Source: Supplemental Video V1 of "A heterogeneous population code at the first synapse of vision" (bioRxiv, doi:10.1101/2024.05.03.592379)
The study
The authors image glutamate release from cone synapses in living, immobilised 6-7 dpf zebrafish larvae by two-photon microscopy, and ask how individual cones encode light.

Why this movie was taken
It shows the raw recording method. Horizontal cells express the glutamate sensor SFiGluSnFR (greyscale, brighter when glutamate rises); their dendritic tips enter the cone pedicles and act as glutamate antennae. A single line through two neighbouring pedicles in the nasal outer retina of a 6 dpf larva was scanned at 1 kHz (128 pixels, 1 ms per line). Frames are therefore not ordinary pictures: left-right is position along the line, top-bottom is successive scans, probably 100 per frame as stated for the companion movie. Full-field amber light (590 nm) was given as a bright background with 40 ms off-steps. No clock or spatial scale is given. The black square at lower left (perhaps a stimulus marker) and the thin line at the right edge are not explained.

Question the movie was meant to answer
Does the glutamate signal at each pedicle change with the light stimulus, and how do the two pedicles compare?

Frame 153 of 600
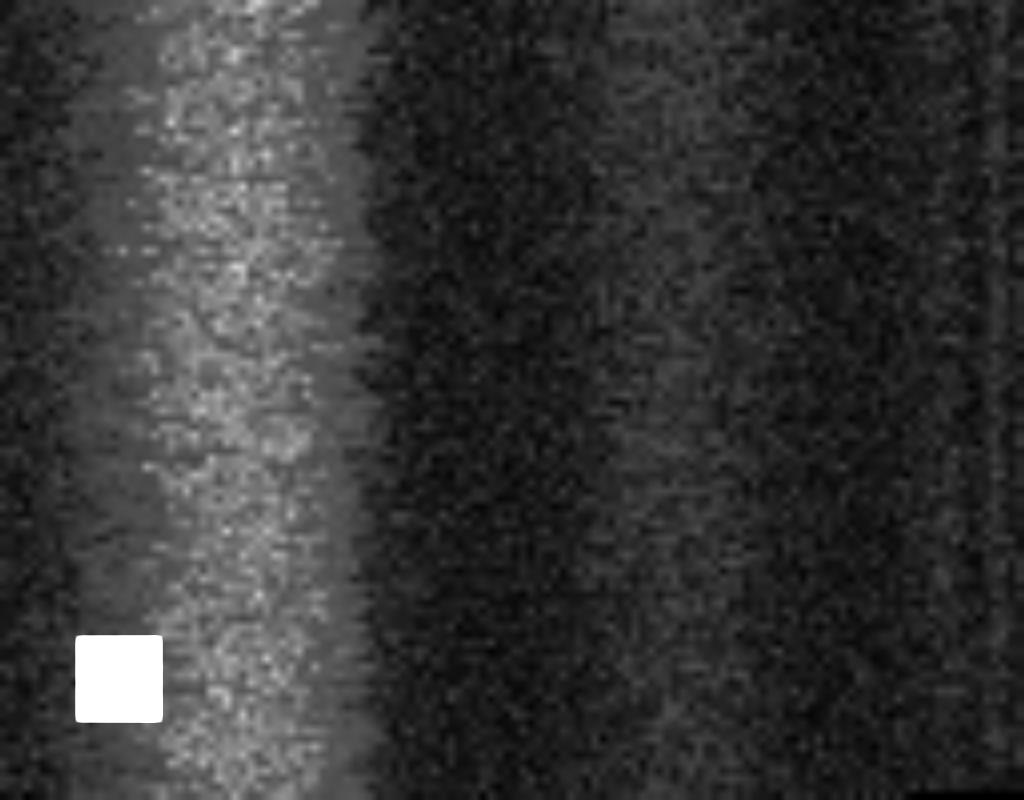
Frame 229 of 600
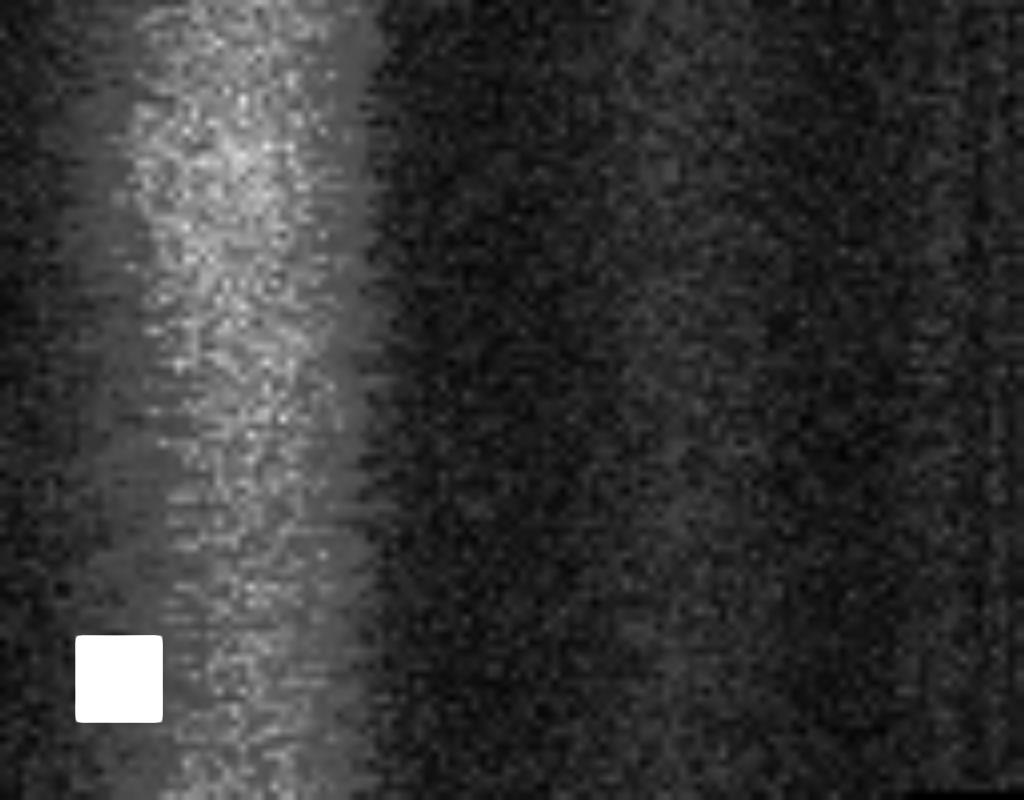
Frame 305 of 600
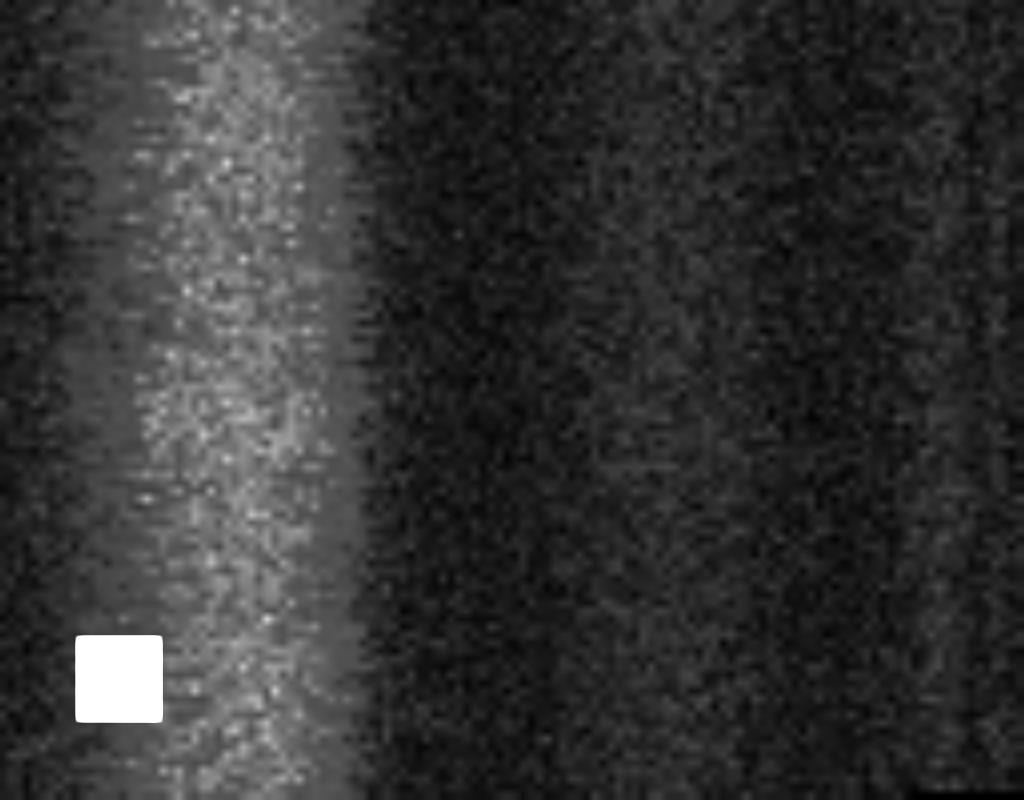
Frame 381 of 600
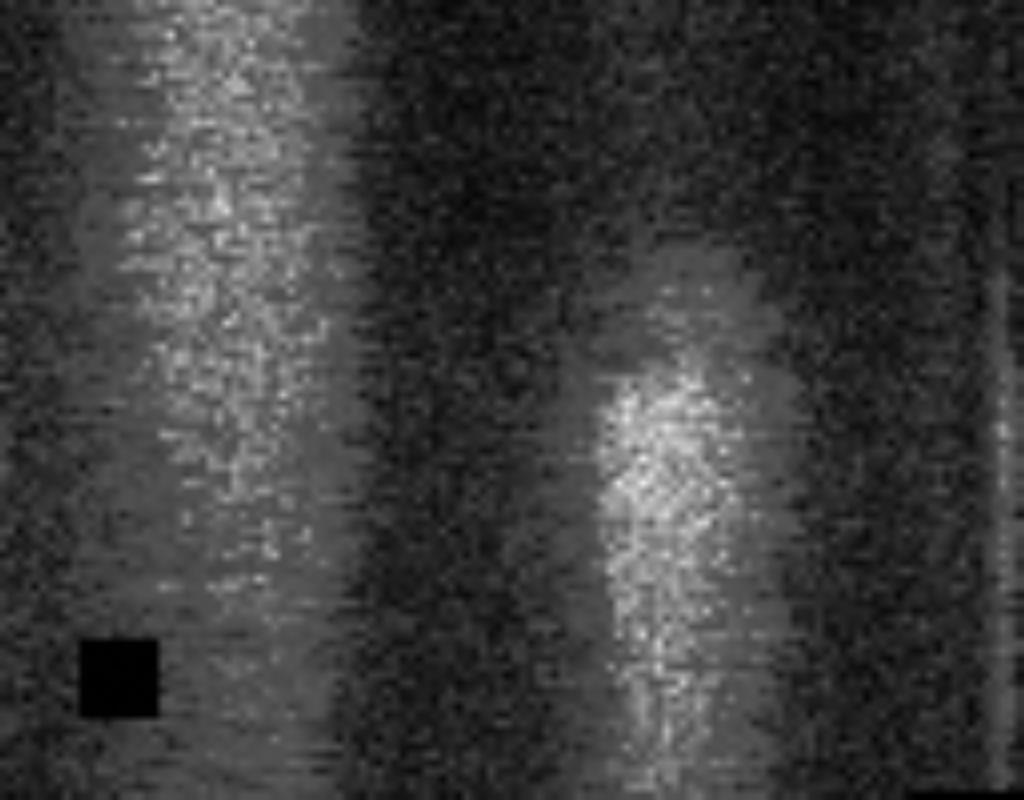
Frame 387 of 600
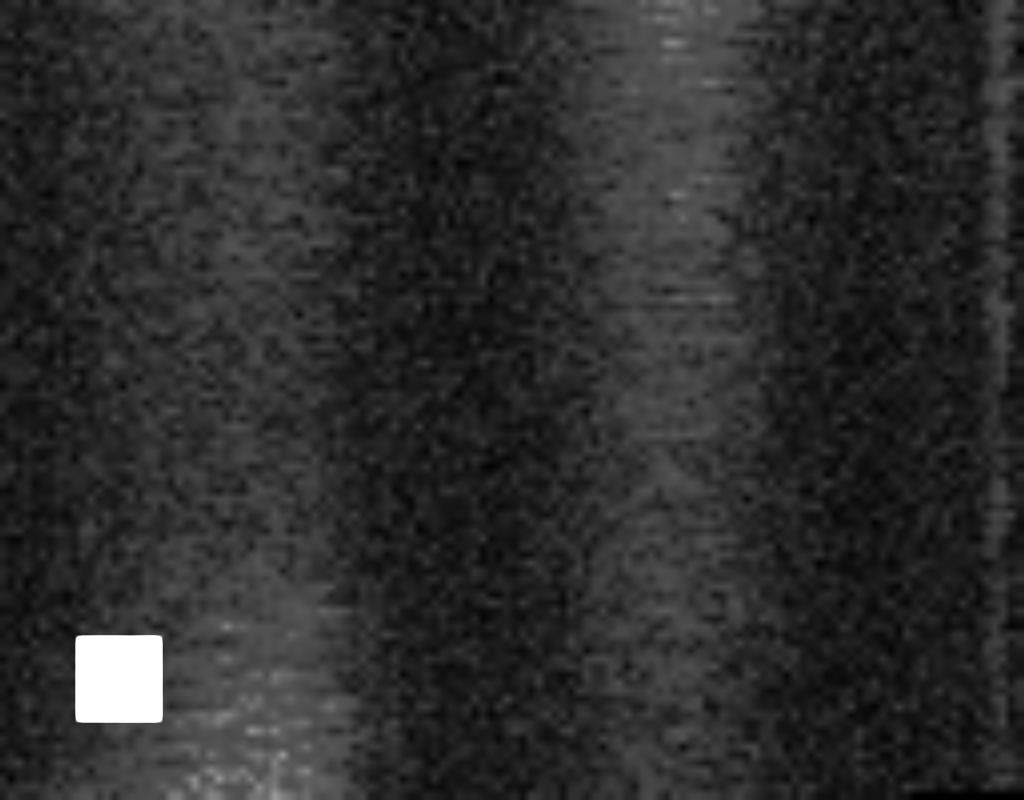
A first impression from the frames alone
Dark-step bursts grow over the flicker train instead of running down. Frames show: the burst core in 86 is modest, larger in 171 and 206, and strong in 291, 376, 381, 471 and 531. The notes found an unchanged first rise, an added second surge, and an unchanged sustained level in darkness. The burst at 571 stays large after 2 s of steady light. Established knowledge: repeated stimulation often depresses transient release by depleting docked vesicles. Inference: the cone may be adapting to light, enlarging its ready pool, or improving calcium-channel coupling. A stable plateau argues against a general gain in sensor signal, but not against drift that brings a transient site onto the line.

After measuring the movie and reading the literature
Cone's dark-flash signal grows in steady light
After a bright light is switched on, a zebrafish red cone's glutamate burst to each brief dark flash starts weaker and later and becomes larger and quicker over about 20 seconds, most likely, though not proven, because the cone is adapting to the light rather than because its synapse is strengthening.

A red cone releases glutamate in darkness and is silenced by bright light. In V1 the light is interrupted 98 times for 40 ms. In its one red cone the bursts do grow: summed over the pedicle, late responses are about 1.6 times early ones. They are flat for 18 steps, mixed until about step 40, then level. The movie's non-linear grey band near 80 exaggerates the bright core, so the reader's unchanged first stage plus added second stage is not established. Onset comes 3-4 ms earlier at fixed threshold and 2-3 ms earlier scaled to peak. Against a simple quickening, time to half-peak lengthens because the peak is taller and later. A 2-pixel shift of the R profile may add a little.

What cannot be tested comes first for the cause: no voltage, photocurrent or calcium was recorded, there is no flicker-free control, and time in light is confounded with step number. The explanation is therefore inferred.

The companion V2, one scan with four cones, narrows it. Before 12 s, off-steps of 30-100 ms fail in all four (0 of 6 each), although each had been releasing in the dark beforehand. Long steps then return in all four, and their latency falls from 50-61 to 24-36 ms. Sensitivity to 16-20 ms steps rises in three; the far-left cone stays almost unresponsive (1 of 23 late). After 24 s, amplitude to 50-100 ms steps increases in none of four and falls in one, while latency still shortens in all. This favours adaptation of the cone over a growing vesicle pool, though a pool change before 24 s remains possible. Recovery does not follow duration perfectly.

The strongest rival is horizontal-cell feedback. The paper's feedback block makes cones slow and insensitive, like the early state. But it also lowers baseline release, whereas light-level fluorescence falls over time in all four V2 cones; bleaching could hide a rise. I give light adaptation about 70% and feedback about 17%.

The paper plots the effect without describing it: Fig. 1E brightens, Fig. 2A starts nearly empty. Fig. 3A, another cone, lacks slow growth, so it is not universal. Methods note that full light suppresses release for tens of seconds. Nearest opened work is mouse rods escaping saturation and growing mouse cone ERGs. What remains new is the seconds-long time course at single cone synapses in vivo, in five cones. It is a useful caution for pooled sensitivity estimates, but of a known kind.

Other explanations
1. Build-up of horizontal-cell feedback after light onset: about 17% as main cause, larger as contributor. For: the paper's feedback block with HEPES slows the -100% response in n = 4 cones (Fig. S3K) and CNQX lowers sensitivity and frequency limit (Fig. 6), which resembles the early state; across 70 cones speed and threshold go together (S3F). Against: block also lowers baseline release, so growing feedback should raise release in light, yet V2 light level falls in 4 of 4 cones (31.6 to 25.6, 26.1 to 22.0, 17.0 to 14.4, 32.8 to 28.7) and V1 R light level does not rise; bleaching could mask a rise. Not excluded. The V1 G cone is no clean readout: its suppression recovers later (176 to 195 ms) but does not deepen.
2. Synaptic facilitation, larger vesicle pool or better calcium-channel coupling: about 8%. For: growth during repetition; long-step amplitude rises over the first 24 s. Against: no later amplitude increase in 4 of 4 cones while latency keeps falling. A pool change before 24 s is not excluded.
3. Drift: under 5% as main cause, possible minor share in V1. For: 2 px R shift and unequal flanks. Against: whole-profile sum grows 1.6-fold, onset is earlier, and 4 of 4 V2 cones change.
4. Display scaling: exaggerates the core and probably the two-stage look, but does not create growth (V2 histogram smooth; Fig. 1E brightens).
5. Sensor change or bleaching: under 3%; dark level roughly stable in V1, and bleaching lowers responses.

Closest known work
NEAREST OPENED: PMC5703729, mouse rods fall silent after a step to bright light and regain contrast responses over minutes under constant light, partly through bleaching. Same: silence, then escape. Differs: rods, minutes, ganglion-cell/ERG/LGN readouts, no glutamate.
PMC4475018 (opened): mouse photopic ERG; a-wave grows 1.5- to 2-fold over 3-5 min, b-wave growth needs the normal photoreceptor-to-bipolar synapse. Same: cone-pathway growth after background onset. Differs: whole-eye flashes, minutes. Its synaptic dependence is a reminder that growth need not be purely phototransduction.
PMC7546330 (opened): mouse photopic b-wave grows about 2.6-fold in 15 min, attributed to rod-cone uncoupling, a mechanism not tested here.
PMC6203770 (opened): mouse cones partly recover within seconds of a light step, also without GCAPs and recoverin. Same: candidate mechanism. Differs: no release, no dark steps.
PMC10165083 and PMC12008237: search openings only.
LEFT AS NEW: the seconds-scale recovery and quickening of dark-step glutamate release at single cone pedicles in vivo, in 5 cones from 2 recordings. Not retrieved in 10 searches, which is not exhaustive.

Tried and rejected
Unchanged first rise: rejected. Linear growth: rejected for a sigmoid (SSE 317 against 655). My first draft's 'release declines, so capacity is fixed' rested on 1 of 4 cones; now narrowed to 'no increase after 24 s in 4 of 4'. Its claim that thresholds fall in order of duration in all cones is withdrawn: 3 of 4, with exceptions. Its 5-6 ms latency shift is reduced to 2-4 ms after bootstrap and peak scaling; half-rise time in V1 instead lengthened (37.4 to 41.6 ms, rho 0.44), because the peak is taller and later, which counts against a simple 'everything is faster' reading. G-cone suppression as proof of stronger red output: rejected. Exact linear scale: inversion had flat segments and imperfect noise scaling, so folds are approximate. Shared trial-to-trial events: core and edge spot r 0.77 but may be the same cone or optically mixed; V2 correlations weak to moderate. First V2 marker clustering was ambiguous, replaced by digit reading with 25 frames for each of 11 durations.

